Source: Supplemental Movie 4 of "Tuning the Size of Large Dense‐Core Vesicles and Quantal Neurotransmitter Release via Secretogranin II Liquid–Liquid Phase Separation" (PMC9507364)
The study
The authors ask what sets the size of large dense-core vesicles in mouse adrenal chromaffin cells, and examine the behaviour of SgII, a protein inside these vesicles, in cells and as purified protein.

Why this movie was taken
It is a photobleaching (FRAP) assay on purified mouse SgII tagged with mCherry, in buffer on a coverslip; there are no cells. The round red objects are two SgII-mCherry droplets; red is mCherry fluorescence, so brightness reports unbleached tagged protein. Related assays used 10 µM protein with 50 mM calcium at pH 7.5 and 25 °C; the legend does not repeat the conditions for this movie. Bleaching with a 561 nm laser at maximum intensity (2 Hz for 5 s in the methods) occurs at 20 s. The legend does not say which part of each droplet is bleached. Single confocal panel; printed clock 0 to 852 s, about 2 s between distinct images (inferred from the frame count). Scale bar 2 µm.

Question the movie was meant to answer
How does the fluorescence of the droplets behave over time after photobleaching, and what does that say about the mobility of the protein?

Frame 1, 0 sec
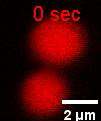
Purified secretogranin II has gathered into two dense, roughly round bodies, about 2.7 and 2.2 µm across at half brightness, with very little mCherry signal in the surrounding buffer. In chromaffin cells, this acidic granin is packed with other cargo inside large dense-core vesicles. Purified granins, SgII included, aggregate at acidic pH and millimolar calcium (reviewed in PMC9526250), probably because neutralised charge lets many weak contacts hold the chains together. Here there is no membrane, so the protein's own interactions must hold each body together; both are far larger than a vesicle of a few hundred nanometres.

The bodies have not been bleached yet. SgII-mCherry fills each one without a visible core, shell or hole, brightest in the middle and fading gradually outward, as a small sphere cut away from its widest level would look. Rounded outlines suggest surface tension shaped a liquid, but a droplet that formed as liquid and later gelled would look the same. The two lie close together without having merged, which one frame cannot interpret.

Bleaching at 20 s will test this. It destroys fluorophores while leaving the protein in place, so signal can return only if unbleached molecules move in, from elsewhere in the droplet or from the dilute protein outside. Fast, full return would mean mobile protein; a lasting dark region would point to a bound network.

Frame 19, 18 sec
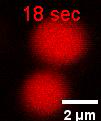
The two SgII bodies hold steady through the pre-bleach baseline: over 18 s neither visibly grows, shrinks, changes shape or moves toward the other, and small differences in grain and outline are no larger than the flicker between neighbouring frames. Their mCherry signal also stays about level, so routine imaging bleaches little protein over this time, and a sharp drop after 20 s could be credited to the bleach pulse.

A steady outline does not mean still molecules. SgII could be exchanging within each body, or with the buffer, in balanced amounts, and evenly labelled protein would hide that traffic.

The bodies also remain unmerged. Fluid droplets that truly touch often fuse within seconds to minutes, but the dim gap suggests these surfaces may not be in contact, and sticking to the coverslip could hold them apart. Their separation therefore does not yet favour a gel over a liquid.

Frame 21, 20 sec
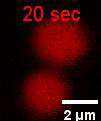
The bleach has begun to destroy mCherry on SgII: within about 2 s both bodies lose roughly a third of their displayed brightness, far beyond the baseline flicker. Their outlines and the gap between them stay essentially the same, so the protein has most likely remained in place with fewer working fluorophores, rather than dissolving.

Both bodies dim together and fairly evenly, with no sharp dark spot. Either the light reached most of both, or smaller bleached zones were smoothed by mixing faster than the frame interval; this frame cannot separate these. The pulse may also still be running, so the drop may not be complete.

This qualifies my first note: if each body is bleached throughout, unbleached SgII must come mainly from the sparse surrounding protein, so a lasting loss would not by itself prove a bound network inside. Some early return could also be mCherry leaving a reversible dark state, without any molecular movement.

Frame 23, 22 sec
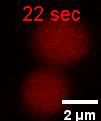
The bleach is still destroying mCherry on SgII faster than unbleached protein can replace it: both bodies lose roughly another third of their remaining displayed brightness, down to a little under half the baseline. Losing a similar fraction in each step is what a steady light dose does to a fixed pool of fluorophores, and fits the 5 s pulse still running. Their outlines hold, so the bodies are not dissolving.

Neither body shows a sharp dark spot or a clearly brighter rim, so no large unbleached reservoir is visible within either. For mixing to erase a local bleach across a 3 µm droplet in about 2 s, SgII would need to diffuse at roughly 0.2 µm²/s or more, possible in a very fluid condensate. Light reaching most of both bodies is the simpler explanation, though not proven.

Mobility cannot be read while bleaching continues; the signal after the pulse ends will be the test.

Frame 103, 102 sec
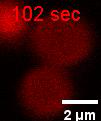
The two SgII bodies stop losing mCherry by about 26 s, when a 5 s pulse should end, with roughly 30% of the starting signal left at their centres. Return begins at once: a few percent within about 6 s, then a slow, steady climb to about 40% by 102 s. Studies of other condensates also see a small, even return right after bleaching, quicker than entry from outside (PMC8580480); mixing or mCherry photophysics may explain it here. The slower climb fits unbleached SgII arriving from the buffer.

The outer zones keep more of their starting signal and gain about twice as fast as the centres, while each body's bright disc looks wider than before the bleach and the dim gap fills in. Lighter bleaching at the edges, entry at the surface, or a focal plane now nearer the bodies' widest level could each do this.

Between 98 and 102 s a third, much brighter body drifts in beside the pair. Its brightness shows that unbleached SgII-mCherry is still readily detected, so the dim bodies really have lost fluorophores. If it fuses, spread of its bright protein would test internal mobility directly.

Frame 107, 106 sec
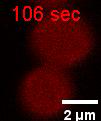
The third SgII body does not stay: it crosses onto the upper body by 104 s, moving roughly 2 µm in 2 s, and by 106 s only a faint part of it shows at the upper body's far edge. That pace suits a free droplet of this size carried by Brownian motion or a weak current. The bleached bodies stay put, so they are probably stuck to the coverslip.

The visitor has not fused. Fusion would have left the upper body larger and brighter, yet it returns to about its earlier size and dimness, with no bright patch of SgII. The visitor may have floated above it without touching, so this says little about whether the surfaces can merge, and the internal mobility test I hoped for has not happened.

The brief brightening at 104 s is therefore borrowed light, laid over the slow climb, which began well before the visitor appeared and is shared by both bodies. Both remain near 40% of their starting signal about 80 s after bleaching.

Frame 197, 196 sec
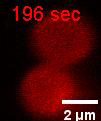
Both SgII bodies keep regaining signal slowly through 180 s: their centres climb from about 40% to roughly 45% of the starting level, slightly faster in the lower body. The third droplet crosses the upper body once more at 108 s and leaves by 112 s without adding a patch of bright protein. Between such visits the climb continues at the same pace in both bodies, which stray light would not produce, so slow entry of unbleached SgII from the buffer is the better reading.

The outer zones continue to gain faster than the centres and are now a few percent brighter, as expected if protein enters at the surface, although uneven bleaching or focus could add to this.

At 196 s the lower body alone flares, most strongly on the side away from its neighbour's gap, with a faint haze spilling into the buffer there. Slow exchange with dilute protein should feed both bodies alike, so this jump is probably another unbleached droplet lying out of focus above or beside the body. A droplet docking and passing bright SgII into it would look similar at first. If the light vanishes, it was borrowed; if it stays and spreads, protein was delivered and can move inside.

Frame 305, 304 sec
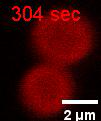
Both SgII bodies continue the slow regain of mCherry signal. The lower body's flare was gone by 200 s, after its haze slid past the neighbouring flank of the upper body, so a passing droplet had lent that light too, without delivering a visible patch of protein. From there both centres brighten steadily, to roughly half of their starting signal at 304 s. A slow rise shared by both fits entry of unbleached SgII from the buffer better than passing droplets do.

By 286 to 304 s the outer zones are about a tenth brighter than the centres. This suggests that SgII enters at the surface and works inward slowly; fast internal mixing would keep the brightness even. A centre bleached harder than the edge could leave a similar pattern.

The outlines barely change over this interval, so incoming protein probably swaps with bleached molecules rather than adding a new coat. The gap between the bodies is now almost as bright as they are, although it was dark before the bleach. They may be touching at this focal level, or blurred light from both may fill the gap; either way they do not round into one.

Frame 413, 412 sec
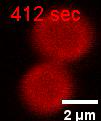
Both SgII bodies keep regaining mCherry signal, slowly and without a jump, to about 56% and 64% of the start at their centres. A nearly constant rise over minutes makes return from a mCherry dark state a less likely main cause; unbleached SgII is most likely still entering from the buffer and exchanging with bleached molecules, since neither outline grows.

The rims are now 15 to 20% brighter than the middles, but the centres brighten too, as they have from the first minute. That supports entry at the surface followed by slow inward movement, although protein entering above and below the focal plane would also brighten the centre. If internal diffusion sets the pace, crossing about 1.5 µm in several minutes implies of order 0.001 µm²/s, a very viscous material. The steady pace fits a limited outside supply at least as well: a droplet refilling by internal diffusion from a plentiful supply would brighten fastest at first. SgII could then move faster inside.

The bodies still do not fuse, and recovery remains incomplete.

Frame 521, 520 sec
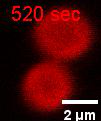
Both SgII bodies keep taking up unbleached protein at a slow, steady pace: the centres rise to about 64% and 73% of the start by 520 s, with no sudden flare from a passing droplet. Neither outline grows, so exchange with bleached molecules still explains the gain better than added material does.

The lower, smaller body stays the brighter of the two. A smaller droplet has more surface per volume and a shorter path to its centre, so it should refill sooner whether supply or internal diffusion sets the pace; but it led by a little from the end of the bleach, so unequal bleaching may also contribute.

The upper body's rim is brightest along one arc on its lower flank, to one side of the neck. The arc was faintly present within seconds of the bleach and not clear before it, so that flank was probably bleached less or is seen at a different level; uneven entry could add to it. If SgII mixed quickly inside, an arc of protein should even out within seconds to tens of seconds, so its persistence favours slow internal movement, unless it reflects droplet shape or focus. The continued lack of fusion adds little while contact remains unproven.

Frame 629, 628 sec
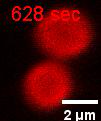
Both SgII bodies are still exchanging bleached protein for unbleached, but slowly: their centres rise from about 64% to 72% and from 73% to 82% of the start between 520 and 628 s, with no bright droplet crossing them and no growth in outline.

The rims stay brighter than the centres, and the upper body's lower-flank arc persists. This gradient need not mean that the interior is locked. If SgII keeps entering at the surface while diffusing inward slowly, the rim will stay ahead even as the centre fills; rapid internal mixing would flatten it. My rough 0.001 µm²/s remains plausible only as an order of magnitude. A less mobile core, or a more deeply bleached one, could also keep the middle dim.

The continuing rise shows that the exchangeable pool is not yet exhausted, so no final immobile fraction can be assigned. The discs now shrink slightly, the gap between them darkens again and haze in the buffer grows a little. Both bodies change together, so the focal plane is probably sliding away from their widest level; it must contribute something to rim brightness, which now exceeds the pre-bleach level at the same distance from the centre. The bodies still do not merge.

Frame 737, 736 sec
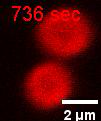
Both SgII bodies are still trading bleached protein for unbleached, with gains at both centres: about 72% to 77% of the start in the upper body and 82% to 90% in the lower between 628 and 736 s. The rise flattens after about 700 s, and the upper rim has already stopped gaining. A slowing gain is expected as bleached molecules become fewer, but routine imaging may also bleach some mCherry over hundreds of scans, so a coming plateau could be influx balanced by that loss rather than SgII that cannot move.

The centres remain dimmer than the rims, and the upper body's lower-flank arc persists within frame-to-frame scatter. Its long survival still fits slow internal movement, with uneven bleaching or droplet shape as alternatives.

Neither body grows or rounds into the other. Both discs continue to shrink slightly and the gap between them darkens, again in step, which points to a slow change of focus. A passing droplet shows only as a faint haze beside the lower body at 692 s and leaves nothing behind.

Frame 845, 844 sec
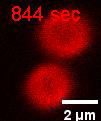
The SgII bodies stop gaining signal and then dim: both centres hold near their peak, about 77% and 90% of the start, until roughly 780 s, then fall to about 69% and 82% by 844 s. Centres, rims and even the faint haze in the buffer drop together. Loss of protein from the bodies would not dim the buffer, so drifting focus or weaker excitation is the likelier cause; imaging bleaching may contribute, but it would have to overtake recovery abruptly. The end level therefore does not measure an immobile fraction.

The upper body's lower-flank arc persists, and both centres remain dimmer than their rims. Gradients that outlast many minutes are hard to reconcile with freely mixing SgII, unless droplet shape, uneven bleaching or focus creates them.

The two bodies still do not fuse. In the study's companion movie of unbleached SgII-mCherry, droplets of about this size that touch do fuse, and one pair becomes nearly round in about 10 s. Lack of fusion here is therefore better explained by surfaces that do not truly meet, or by ageing, than by a rule that SgII is always gelled. Because both bodies seem to have been bleached broadly, scarce outside protein could also have slowed the return, so internal mobility is not cleanly isolated.

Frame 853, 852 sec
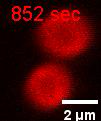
Neither SgII body changes clearly in the last 8 s: mCherry brightness slips by about 1%, no more than flicker but in line with the dimming under way, and the upper body's lower-flank arc persists. The bodies end the movie separate, with steady outlines and only partly recovered, at about 68% and 81% of the starting signal in their centres, from a floor near 30%.

The answer is therefore slow, incomplete return over nearly 14 minutes. SgII is not permanently locked in place, since unbleached protein most likely did enter, but there is no sign here of fast mixing across microns. How much of the missing signal is immobile protein, scarce outside supply, imaging loss or focus stays unresolved; bleaching half of one droplet would separate internal movement from supply.

Slow here need not mean slow in a cell. Diffusion time scales with distance squared, so if my rough mobility held in a vesicle about ten times smaller, SgII could mix in seconds, though its crowded, acidic lumen may differ.

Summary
Purified SgII condenses without a membrane into two dense bodies, held together by its own weak contacts (in other work on granins, aided by acid and calcium; PMC9526250). They are steady from 0 to 18 s. From 20 s the laser destroys mCherry across both, with a little under half the displayed signal left at 22 s and a floor near 30% at their centres by 26 s. The protein probably stays in place.

Recovery starts at once and is nearly steady: the centres reach about 40% by 102 s, 49 to 55% by 304 s and 72 to 82% by 628 s. Passing droplets lend brief light at about 104, 108 and 196 s. Unbleached SgII most likely enters from the buffer and swaps with bleached molecules. The centres peak near 77% and 90% around 740 s, then dim to 68% and 81% by 852 s. The bodies never fuse. They shift together by about 0.5 µm; their discs look wider with tighter edges after the bleach, then shrink from about 300 s, and the gap between them fills and reopens. Focus drift has therefore probably altered the curve, and with dimmer haze it may explain the late fall.

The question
Partly. Fluorescence falls sharply (20 to 26 s), then returns slowly over minutes (compare 26, 304 and 628 s), to a substantial but incomplete level. SgII is therefore not permanently locked in place: at least part of it most likely exchanges, over minutes rather than seconds. The lagging centres suggest slow internal movement, but the movie does not isolate that mobility. Both bodies seem bleached throughout, and the steady climb with no visible delay at the centres fits a scarce outside supply at least as well. Imaging loss, focus drift and the late dimming affect the final level. No firm diffusion coefficient or immobile fraction can be claimed.

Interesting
1. The rims stay ahead of the centres (304 to 852 s). SgII may enter at the surface and creep inward, or the core may be less mobile. Moderately sure of the pattern, less of the cause: the outer zones already kept more signal just after the bleach, so uneven bleaching or focus could mimic it. Test: bleach half of one droplet, which separates internal mixing from exchange with outside (PMC9758202), and separately add differently labelled SgII outside.

2. The neighbours do not fuse in 14 minutes, and a droplet passes over the upper body without merging (104 to 110 s). Yet in the companion fusion movie, SgII-mCherry droplets of similar size merge and become nearly round in about 10 s. No true contact, ageing or a charged surface could explain the difference; permanent gelling is not needed. Test: push droplets together with optical tweezers at different ages and calcium levels.

3. The smaller lower body regains more signal (90% against 77% at peak). Shorter paths and more surface per volume could speed exchange, which might make vesicle-sized condensates far quicker. Low confidence from two bodies. Test: measure recovery across many droplet sizes, then inside vesicles.

